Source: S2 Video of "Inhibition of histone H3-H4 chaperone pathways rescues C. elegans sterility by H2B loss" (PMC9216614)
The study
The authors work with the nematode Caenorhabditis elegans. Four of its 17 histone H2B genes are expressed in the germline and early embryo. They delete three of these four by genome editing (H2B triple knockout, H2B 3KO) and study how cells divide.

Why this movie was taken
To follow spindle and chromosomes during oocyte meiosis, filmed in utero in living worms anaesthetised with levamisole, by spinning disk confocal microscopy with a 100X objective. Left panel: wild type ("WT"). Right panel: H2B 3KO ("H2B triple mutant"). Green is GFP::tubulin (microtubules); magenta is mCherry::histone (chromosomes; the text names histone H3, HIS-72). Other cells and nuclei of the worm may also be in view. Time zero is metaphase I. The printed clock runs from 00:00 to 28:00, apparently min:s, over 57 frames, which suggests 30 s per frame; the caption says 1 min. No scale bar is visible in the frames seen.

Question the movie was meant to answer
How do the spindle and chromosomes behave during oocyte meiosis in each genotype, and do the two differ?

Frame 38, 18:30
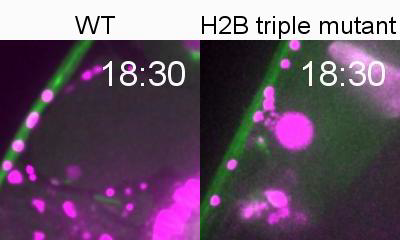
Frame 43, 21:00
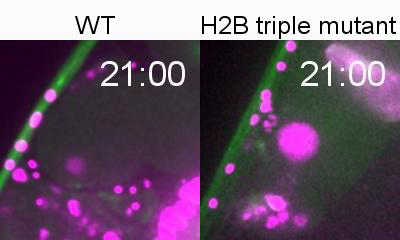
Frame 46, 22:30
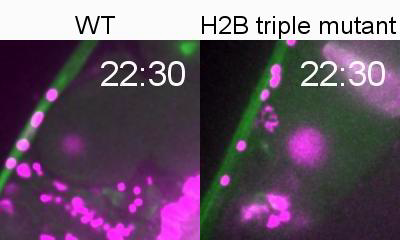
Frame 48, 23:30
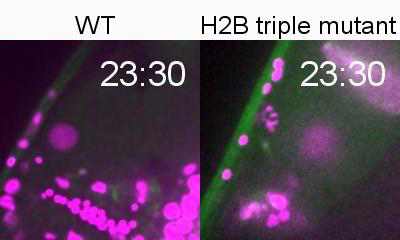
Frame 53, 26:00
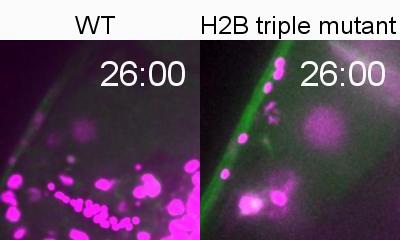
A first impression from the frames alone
Abandoned cortical chromatin changes from lacy strands into a ring of separate condensed bodies while its sister set is an interphase-like nucleus. Seen: from 03:00 to about 15:00 the cortical set is loose and strand-like. From about 17:30-18:30 it resolves into distinct small bodies, clearest as a hollow rosette of roughly half a dozen clumps at 22:30-24:30, and only a few larger clumps are seen at 27:00-28:00. The large nucleus is round and smooth throughout this period. Inference: the cortical set may re-individualise into a metaphase II-like arrangement, or be in a polar body that keeps an M-phase-like state. Two chromatin masses that were touching would then occupy different cell-cycle states. The late drop in clump number could be fusion, rotation or focus. A changing focal plane could also sharpen clumps that were always separate.

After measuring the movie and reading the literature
Leftover egg chromosomes stay as separate clumps
In one filmed worm egg short of histone H2B, the chromosomes that should have been thrown out stay at the egg's edge as a few clumps while their partner set swells into a large nucleus, as the paper's own figure already shows; whether the clumps truly separate late or just come into clearer view is not settled.

The tests that would settle this finding (z-stacks, membrane, envelope and phospho-H3 markers, a second mutant oocyte) are not in the material available. Everything below rests on 1 of 1 H2B 3KO oocyte.

In wild-type worms an egg discards chromosomes after each of two meiotic divisions. In this mutant egg the first division starts, the inner set rounds up and swells roughly eightfold in area by frame 45, and the outer set stays at the cortex. The first reader saw that set change from lacy strands to a ring of bodies.

The late bodies are there. In 8 frames (43-50) the dips between clumps are 0.44-0.63 of peak height, against 0.10-0.47 in 13 early frames. Several results go the other way. Frames 12-13 already have five maxima with dips of 0.40-0.47; frames 54 and 57 fall back to 0.25; blurring removes the late advantage; and core area does not shrink, which speaks against compaction. Focus also moves: the nucleus loses two thirds of its brightness between frames 45 and 49, and the set halves between frames 50 and 51 and recovers by frame 54. Frames 43-45 precede the main shift and still show dips of 0.49-0.55, the best evidence for a real change. The claimed start at frames 36-42 cannot be measured beside saturated nuclei, and the late fall in clump number is no evidence of fusion.

A spindle-bearing metaphase II state is unlikely. The oncohistone oocyte in S5 has a metaphase II array that also looks like a ring of clumps, and it is strongly tubulin-positive; the 3KO ring has tubulin close to cytoplasmic level. In S5 the first polar body is a compact dot, with one maximum in 5 of 7 frames. Enclosure remains untested; the authors draw the set inside the cell and write that no polar body formed.

That one set looks nuclear and the other does not is seen. That they are in different cell-cycle states is inference: the outer set may simply have built no envelope.

The source paper already pictures the event. Figure 2F shows the ring at 23 min and arrowed clumps at 28 min, and Figure 2E draws small chromosomes spreading apart beside one large nucleus, with the overall pattern at 87.5% of 24. The passages read do not discuss the split fate. In the nearest other case opened, Ran-GEF depletion, outer chromosomes rejoin a meiosis II spindle. What remains new is small: the timing, and the question why only the inner set became a nucleus.

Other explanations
The rivals overlap, so the figures do not sum to 100%.
1. Clumps always separate, made clearer by focus, rotation and loss of haze: about 40% as the whole explanation of the change. For: frames 12-13, blurred measure, constant area, plane shifts. Against: high dips at frames 43-45 with the nucleus still bright.
2. Metaphase II-like re-individualisation with a spindle: about 5%; without a spindle: about 10%. For: ring-like layout, similar to the metaphase II array of the 1 oncohistone oocyte at 9-15 min. Against: that array is strongly tubulin-positive by eye, whereas the 3KO ring is at cytoplasmic level.
3. Set enclosed in a polar body with its own cell-cycle state: about 20%. For: cortical position. Against: authors' outline and statement; PB1 of the 1 oncohistone oocyte was a compact dot, with 1 maximum in 5 of 7 frames and 2 in the other 2 (frames 11-17), and one dot by eye in the 1 control. Tubulin level cannot decide enclosure.
4. Fragmenting or dying chromatin, or micronuclei: about 10%. No marker tests it; the bodies do not swell like the sister.

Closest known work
Nearest: PMC9216614 (source, opened), which pictures and draws the same event. Left as new: only the timing of clump separation and the explicit contrast between a nuclear and a non-nuclear sister set, both from 1 oocyte and unproven.
PMC11042349 (passages opened): Ran-GEF depletion, first polar body fails; same failure, but the outer chromosomes merge into the metaphase II spindle. It describes six univalents in a pentagonal array end-on, which the ring resembles.
PMC7571700 (passages opened): cls-2 and mei-1 oocytes often fail to extrude the meiosis I polar body; no split fate of the two sets in the passages read.
PMC4521082 (passages opened): female chromatin normally gains a nucleoporin ring at the end of anaphase II and decondenses; background only.
Searches gave no closer case; this is a limited, title-and-abstract search.

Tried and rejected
Somatic-nucleus edge sharpness as a focus reference: flat (46-53) even when the set dimmed by half, so it does not report focus at the set. First clump measure used a background contaminated by the nucleus in frames 43-47; replaced by a far cytoplasmic region. Late compaction: rejected, since core area did not shrink. Fusion from the late drop in number: rejected as focus-confounded. Chromosome counting: too few pixels. Green level as a test of enclosure: cannot tell a cytoplasm-filled polar body from the egg. Automatic PB1 finding in the oncohistone movie missed the body in frames 10, 18 and 19, so these are not counted. Duplicate frames: differences in the mutant panel never near zero.

